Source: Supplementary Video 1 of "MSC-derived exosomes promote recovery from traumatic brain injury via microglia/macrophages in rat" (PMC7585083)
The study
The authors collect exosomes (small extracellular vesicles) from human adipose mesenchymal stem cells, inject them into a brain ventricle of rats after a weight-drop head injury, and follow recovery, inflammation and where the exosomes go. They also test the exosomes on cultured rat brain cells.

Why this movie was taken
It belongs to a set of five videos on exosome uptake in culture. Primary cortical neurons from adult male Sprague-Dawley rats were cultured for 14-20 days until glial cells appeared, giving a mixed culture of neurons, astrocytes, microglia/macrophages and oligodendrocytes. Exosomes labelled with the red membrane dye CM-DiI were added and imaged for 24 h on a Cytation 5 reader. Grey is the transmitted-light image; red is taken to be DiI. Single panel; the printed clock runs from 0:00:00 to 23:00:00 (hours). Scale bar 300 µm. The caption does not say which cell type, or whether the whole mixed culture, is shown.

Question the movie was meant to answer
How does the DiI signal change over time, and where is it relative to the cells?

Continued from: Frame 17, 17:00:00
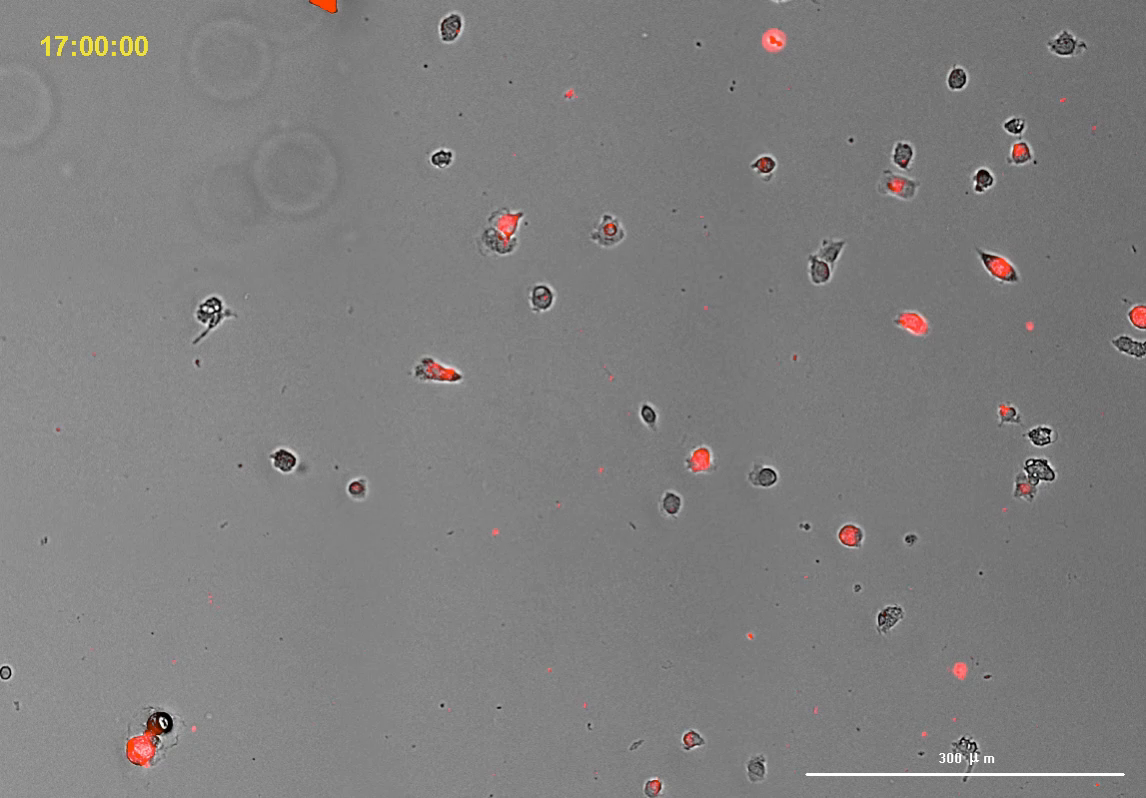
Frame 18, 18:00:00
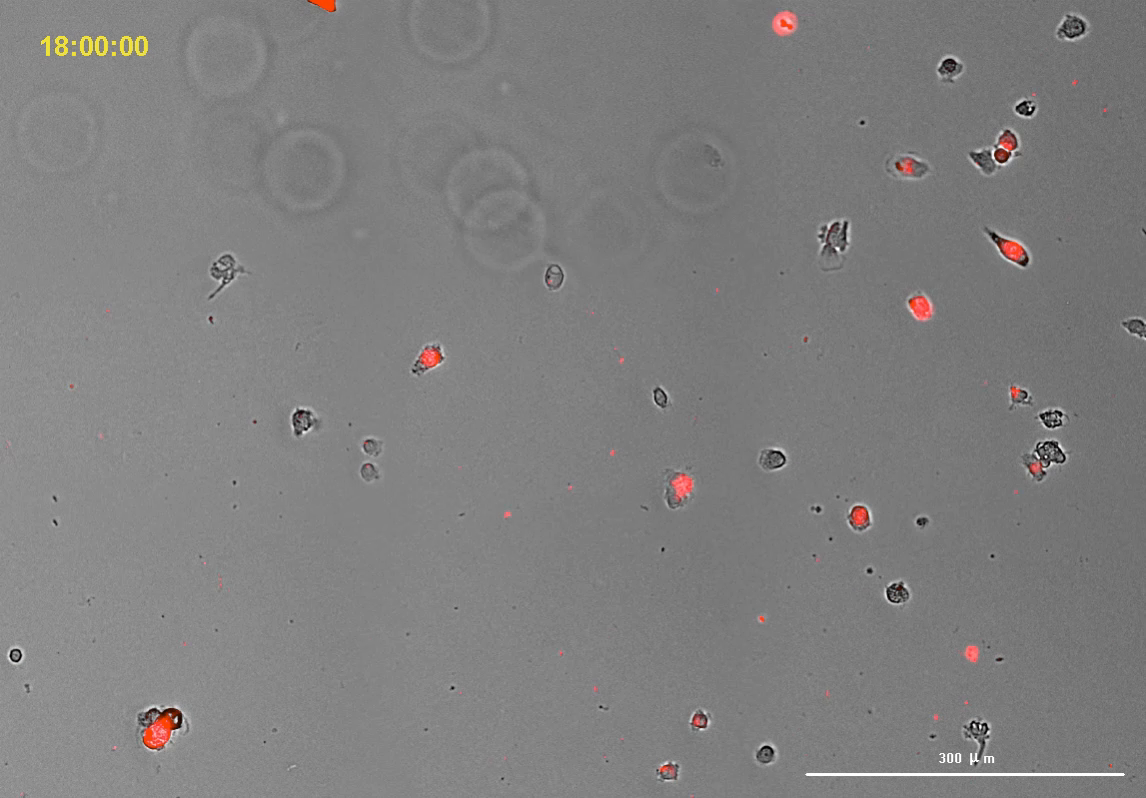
The labelled cells are still crawling and reshaping with their DiI, and some now meet neighbours. One labelled cell moves roughly 50 µm to where an unlabelled cell sat. A single larger, spread body remains, with DiI confined to one side. The cells may be overlapping, one may be engulfing the other, or the unlabelled cell may have left; mixing of label is not evident.

The isolated spindle cell shortens and its patches crowd into one, as before. The migrating cell with the edge spot probably travels another 65 µm, joining a labelled cell and a dark round one. The dark cell's new tint could be overlay rather than transfer.

A faintly labelled round cell appears twice, about 23 µm apart, with nearly the same outline and the same small speck of label. It lies where image tiles join, so this is one cell recorded twice, not a division that shares out stored dye. A free clump vanishes with no nearby cell visibly gaining label. Upper-left cells fade amid out-of-focus rings again, so their lost signal does not show DiI release.

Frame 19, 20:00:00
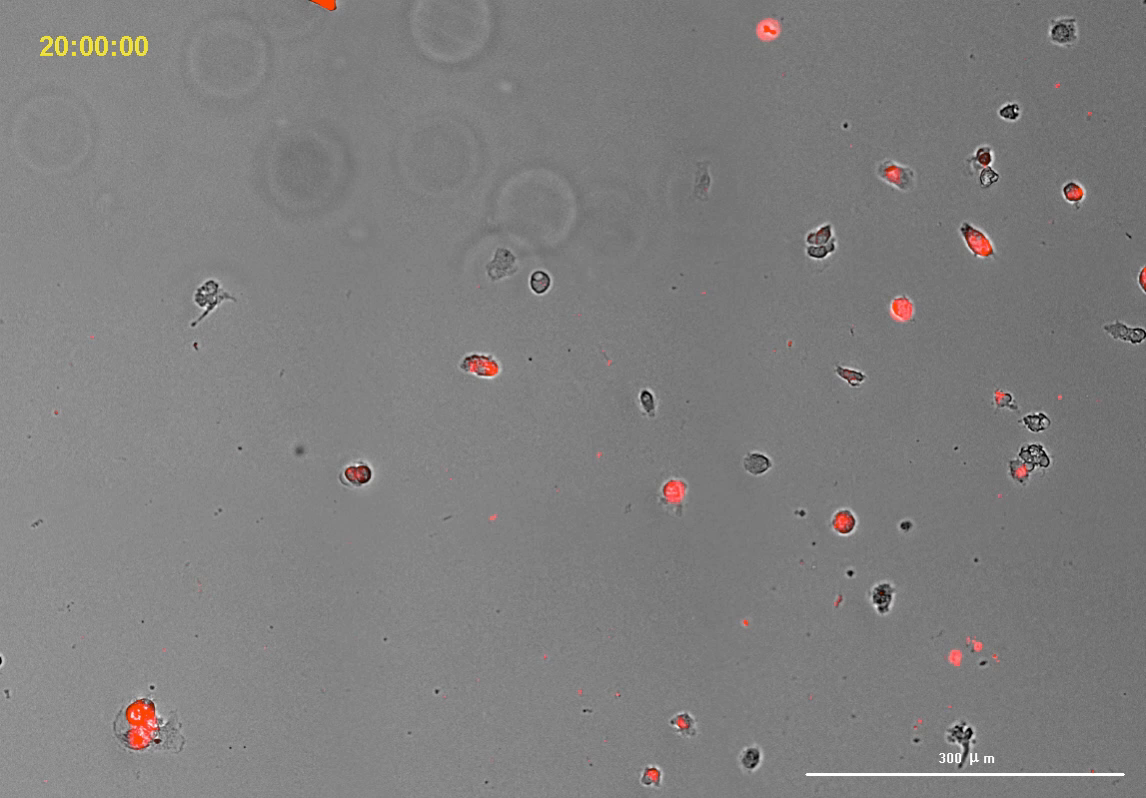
Labelled cells keep carrying their DiI, and some now overlap neighbours closely enough to resemble engulfment. At 18 h, a dark, granular cell lay about 70 µm from a faintly labelled round cell. By 20 h the granular cell is gone from its place, and one body near the round cell's former position holds two labelled rounded parts. These sit about 11 µm apart, close to the spacing at which this round cell has repeatedly been recorded twice where image tiles join, so they are probably one labelled cell. The granular cell may have crept onto it, engulfed it or left view; second-hand transfer of DiI is not shown.

The lower-left body has spread thin, granular, unlabelled cytoplasm. It shows two bright compartments, but one has the shining centre of the dark sphere, so this is probably the sphere overlapping the labelled cell and not a newly engulfed load.

The isolated spindle cell crawls about 65 µm with its patches spread along it again. A labelled cell has left the upper-right trio, perhaps becoming the round labelled cell nearby; the remaining pair shows no clear gain. The smooth oval cell stays clear, and free clumps persist.

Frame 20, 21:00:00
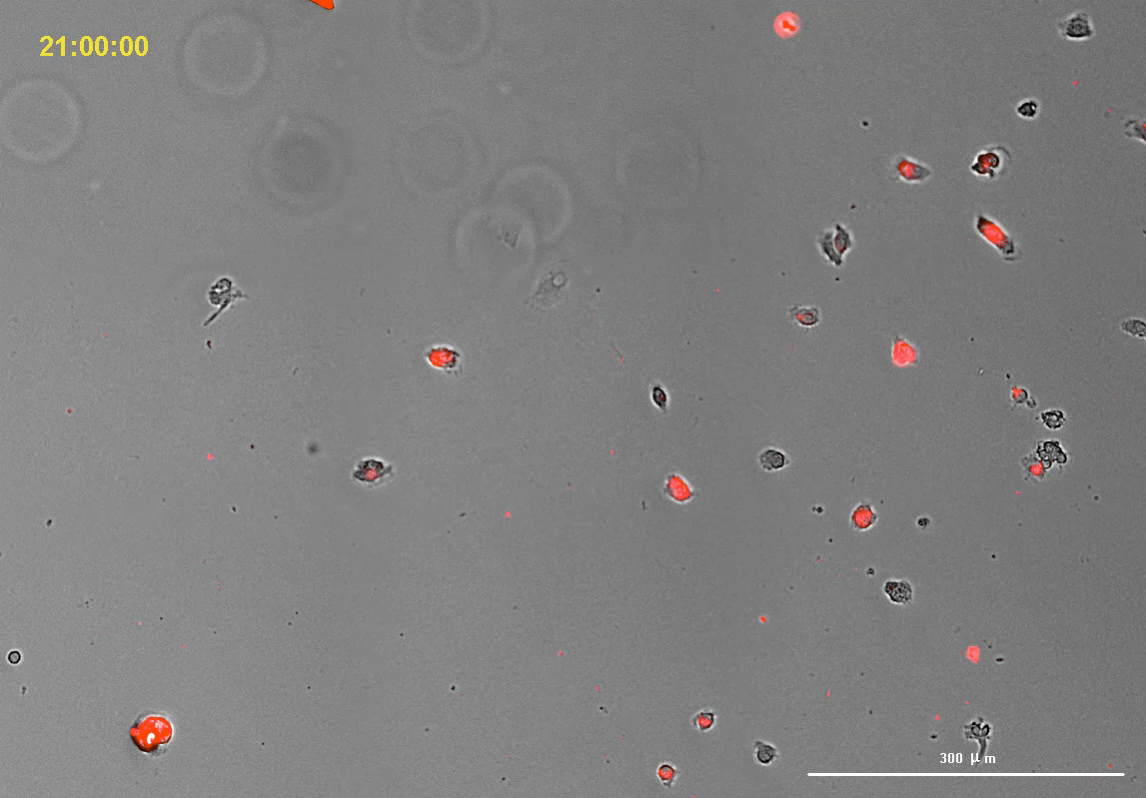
The cells are still probably scavenging free DiI clumps. A faintly tinted cell appears to crawl about 75 µm to where a small clump had rested. The clump is gone, and the cell now has a brighter patch at one end, consistent with phagocytosis or macropinocytosis. The hour's gap leaves identity and capture unproven, and several free specks elsewhere also vanish with no cell nearby to take them.

The suspected engulfing cell now shows a single labelled patch amid dark, granular, flattened cytoplasm. A granular cell lying over the faintly labelled round one fits, and so does one living cell spread over an engulfed load. The lower-left body looks compact as its granular fringe withdraws and the refractile sphere still overlaps its label.

In the upper-right pair, both members now sit in one compact body with a thin crescent around it: engulfment or tight overlap. The isolated spindle cell crawls about 50 µm as its label again gathers toward one end. The smooth oval cell remains essentially clear.

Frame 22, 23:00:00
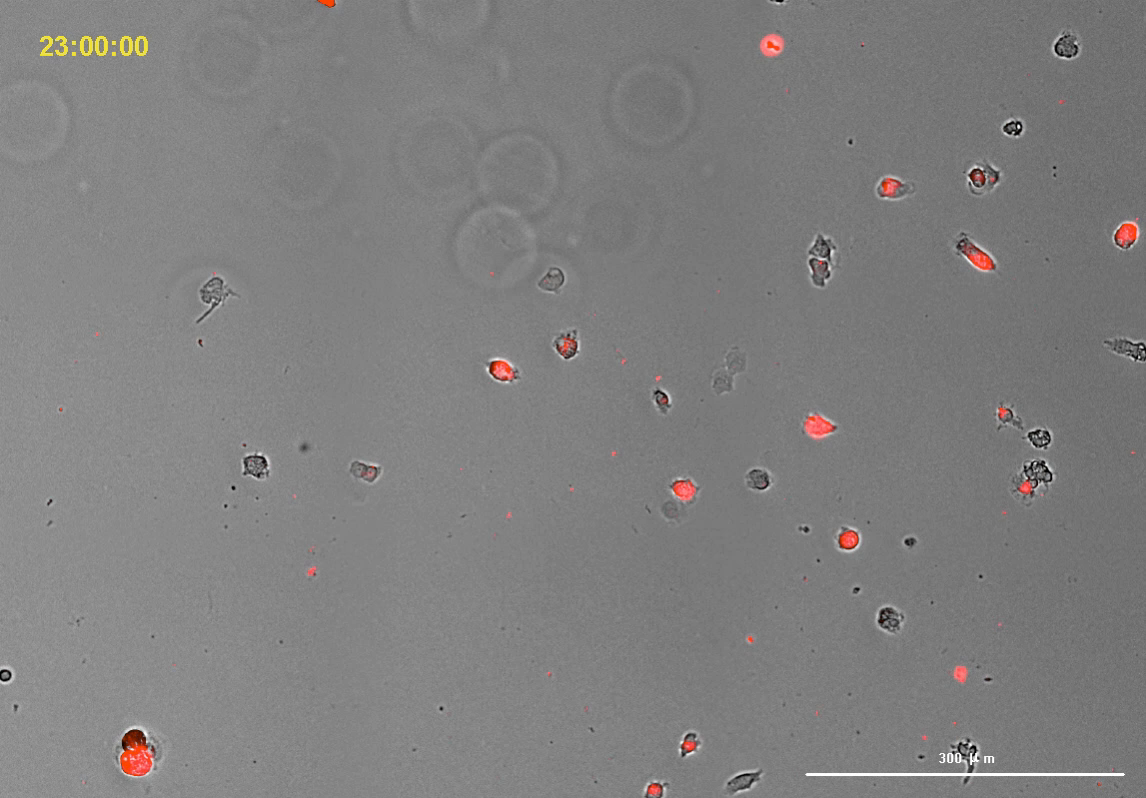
Labelled cells end the recording still motile, rearranging DiI they already hold. The isolated spindle cell crawls another 65-70 µm with its load, and a heavily labelled cell about 85 µm. One elongated cell barely moves, yet its label spreads along the body and collects at the opposite end, consistent with endosomes being transported, perhaps as the cell repolarises.

The suspected engulfing cell now comes apart: a granular, nearly unlabelled cell lies about 55-60 µm away at 22 h and about 100 µm away by 23 h, leaving the faintly labelled round cell behind. The two had probably overlapped, so engulfment is not needed to explain their brief union. The upper-right pair also partly separates. At lower left, the dark sphere shifts off the label, so it too had only overlapped the labelled cell.

The smooth oval cell stays essentially clear, and free clumps remain. The movie thus supports selective, probably endosomal storage of DiI-bearing material, but does not prove uptake of single exosomes or identify the takers.

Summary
Motile cells in this sparse culture collect DiI-bearing material, probably by phagocytosis or macropinocytosis, and appear to store it in endosomes or lysosomes. In other work, primary microglia and astrocytes take up DiI-labelled vesicles by these actin-dependent routes and sort them to endo-lysosomes, microglia more efficiently (PMC10313565). At 0 h most cells are rounded or short spindles with little clear label; many spread by 1 h. From 3 to 7 h some gather label, most clearly an isolated spindle cell that meets a clump at 5 h and holds separate patches along its body by 6-7 h, as the free clump disappears. Label then becomes concentrated in larger deposits (10-13 h). From about 10 h, labelled cells mostly carry and rearrange what they hold as they crawl, round up and repolarise, with possible further clump capture at 21 h. Some cells stay nearly clear to 23 h, including the smooth oval cell. Apparent engulfment of neighbours at 18-21 h is better explained by overlap, since a granular cell later separates, and by one cell being recorded twice where image tiles join. No neurite network is visible, unlike the companion recordings, and cell identities remain unproven.

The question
Partly answered. DiI changes from mostly free specks and clumps at 0-1 h to conspicuous patches associated with many, but not all, cells by 7-13 h, and these persist at 18 and 23 h. The patches are compact, change position within cells and travel with them, which favours internal storage over loose surface attachment; the 4-7 h spindle sequence and the 10-23 h frames show this best. Free clumps also remain at 23 h. Transmitted light cannot prove internalisation. One part of the field is sharp only at 0, 12-14 and 17 h, so labelled cells there appear and vanish with focus; with cells entering and leaving, duplicated cells and overlay tint, this prevents measurement of total uptake. The movie cannot distinguish exosomes from dye aggregates or identify neurons or glia. Lipophilic dyes can also reach cells from protein or lipoprotein without vesicles (PMC5699187), and this movie includes no dye-only control.

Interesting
1. Uptake is uneven: the smooth oval cell stays nearly clear while others fill. Cell type, viability or chance encounters with clumps could explain this. The difference is clear, its cause unknown. Test with IBA1, GFAP and neuronal markers after imaging, a viability dye, and a dye-only control.

2. The large cell carries a dark, bright-labelled inclusion and shows many bright, rounded bodies at 11-14 h. This could be a foamy, macrophage-like state after swallowing debris, unrelated to exosomes. Carriage is well supported, foaminess uncertain. Test with BODIPY 493/503, a lysosomal dye, CD68 and confocal sections.

3. The isolated spindle cell's label tends to spread along its body when it lengthens and gather when it shortens (7-21 h): it spans about 31 µm of a 75 µm cell at 7 h and about 21 µm of a 36 µm cell at 13 h. The link is loose, since the label spreads at 20 h with little lengthening. Passive crowding and motor-driven vesicle transport could both contribute; the mechanism is a guess. Test with faster imaging, LAMP1 labelling and low-dose nocodazole, alongside a check on cell shape.

